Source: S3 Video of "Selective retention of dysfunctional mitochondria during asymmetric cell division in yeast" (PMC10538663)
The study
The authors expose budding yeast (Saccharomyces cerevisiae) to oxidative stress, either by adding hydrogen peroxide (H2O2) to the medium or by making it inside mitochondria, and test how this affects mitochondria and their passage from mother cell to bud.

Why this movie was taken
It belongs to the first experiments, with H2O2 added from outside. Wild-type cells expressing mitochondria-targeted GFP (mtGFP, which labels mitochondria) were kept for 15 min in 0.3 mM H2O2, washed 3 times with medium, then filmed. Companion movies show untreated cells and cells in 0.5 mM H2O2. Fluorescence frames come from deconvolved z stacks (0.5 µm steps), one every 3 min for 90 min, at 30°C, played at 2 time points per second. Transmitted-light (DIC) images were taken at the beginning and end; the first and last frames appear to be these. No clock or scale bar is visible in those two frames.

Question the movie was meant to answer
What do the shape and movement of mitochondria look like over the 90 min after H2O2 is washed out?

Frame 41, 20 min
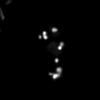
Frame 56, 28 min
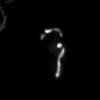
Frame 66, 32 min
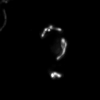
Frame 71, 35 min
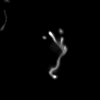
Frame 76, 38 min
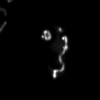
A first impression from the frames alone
Bud mitochondria may be handed back to the mother during early recovery. Seen: at 9-12 min of filming the mother has only one small fragment near the neck and the bud holds a larger mass. At 15-18 min that fragment joins the bud's mitochondria, a long tubule extends into the mother, and the bud's loop straightens. At 15 and 18 min the mother's flank body and far arc are still visibly separate, so they are unlikely to have supplied this tubule. The tubule is then cut inside the bud (21 min), leaving the mother a piece much longer than her original fragment and the bud a short rod. Inference: the mother kept matrix that started in the bud, against the usual direction of inheritance, perhaps rescuing a fragmented mother network with bud mitochondria. Thinning of the mother's own fragment, or material hidden by projection, could mimic this.

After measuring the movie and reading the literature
Mitochondria reconnect mother and bud; return flow unproven
In one yeast cell recovering from peroxide, mother and bud mitochondria repeatedly join and separate; the bud's share of signal goes down after two of four joinings and up after the other two, and the first fall is too small to prove that the bud gave mitochondria back.

Whether the bud gave mitochondria back to the mother cannot be settled here: the needed test, following bud matrix by photoconversion or in raw 3D stacks, cannot be run on one scaled 2D movie of one cell.

The shapes are as described. For 12 minutes the mother holds a broken arc, a flank body and a small neck fragment, and the bud a compact mass. A tubule joins neck fragment and bud at 15-18 min, a gap shows at 21 min, and at 24 min a long piece lies in the mother.

Counted by piece, bud material seems to leave: .356 (SD .035, five time points) falls to .203, while neck plus flank rise to .481. But the mother-attached tubule still crosses the estimated neck at 21 min. By neck line the bud side goes from .33-.35 to about .28, a change of .04-.08. An unlinked bud mass in untreated S1 changes by .10 in one minute.

Some measurements go against an ordinary reading. The mother-side bridge brightens from .13-.18 to .25. A later link period is followed by a larger fall, .454 to .319, which exceeds the scatter of the unlinked bud at 36-51 min, although the bud piece already poked past the neck line then. In the one clear untreated link, in S1, the bud gained instead.

Over the four link periods in this cell, the bud's share falls after two and rises after two, and it ends at .441. That is two-way redistribution without a consistent direction. The first loss is gone by 36 min (.418), so a lasting rescue of the mother is not supported.

Length misleads: in untreated S4 an isolated mitochondrion goes from 24 to 45 px with no visible link and no gain in share.

Mixing of matrix is likely but only inferred. In other cells, soluble matrix protein equilibrates when mother and bud mitochondria fuse (PMC10783438), and movement toward the mother is established. What would be new is a net return after peroxide, and that is unproven.

The source paper uses this movie for reversibility only. Fig 1 compares before and after recovery, S1 Fig covers viability and diamide, and the S2 Table search found nothing on it. Its Introduction already describes two-way movement with fusion and fission.

I judge this an ordinary fusion-fission cycle at the neck, about 75% likely, with cause and function untested.

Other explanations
1. Net handover from bud to mother at the first link, about 20%. For: detached rod .203 against .356, brighter mother-side bridge, a second and larger fall at 51-60 min. Against: the mother-attached tip still lies bud-side at 21 min; bud is .280 at 24 min; change within S1 scatter; 2 of 4 periods go the other way.

2. Unfolding of the mother's own mitochondrion, a likely contributor. In untreated S4 an isolated mitochondrion lengthens from 24 to 45 px between 30 and 33 min with no visible link, share .372 to .356, 1 event. Length is not a measure of content. It does not explain brightening in S3.

3. Supply from arc or flank. Arc falls about .03 and flank possibly .02-.06. At 24 min the flank body has merged with the piece, so the gain cannot be assigned.

4. Projection, deconvolution or scaling. Every frame peaks at 255; summed signal rises from 27,070 to 41,610 at 12-15 min. It can produce changes of the size seen at the first link.

5. Stress-specific rescue of the mother, under 5%. Nothing measures need or function; only one recovering cell.

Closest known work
Nearest: PMC10783438 (opened): bleaching shows matrix mCherry equilibrating when a mother and a bud mitochondrion fuse, and separating again on fission. Same process. Left as new: only the setting (minutes after H2O2 washout) and a possible net direction, which is unproven.
PMC5766657 (review, opened): retrograde movements toward the mother tip and retrograde actin cable flow; not stress recovery.
PMC9010424 (opened): dma1 dma2 bud mitochondria are pulled back to the neck; a mutant.
PMC10703421 (opened): more than 90% of inheritance events form a bridge cut at the neck; usual direction.
PMC10538663 (source, opened): reversibility, and two-way movement in the Introduction.
PMC13470552 (not opened): stress fragmentation.

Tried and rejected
Piece bookkeeping alone (bud .356 to .203, neck plus flank about .31 to .48) rejected as proof, because the mother-attached piece extends past the estimated neck at 21 min. Absolute intensity rejected: each frame scaled to 255. Vacuolar haze as a reference rejected: mask 34-152 px. Length as content rejected because of S4. Gamma 0.7-1.5 does not reverse the direction. My first link call by a fixed margin at the neck marked 48-51 min as linked; a check shows the bud piece separate then and replaces it. S4 as a mother-bud count dropped: mother identity unclear. S1's last time point could not be segmented. S1's late bud mass also varies, .410 to .297, with a piece beside it brightening.

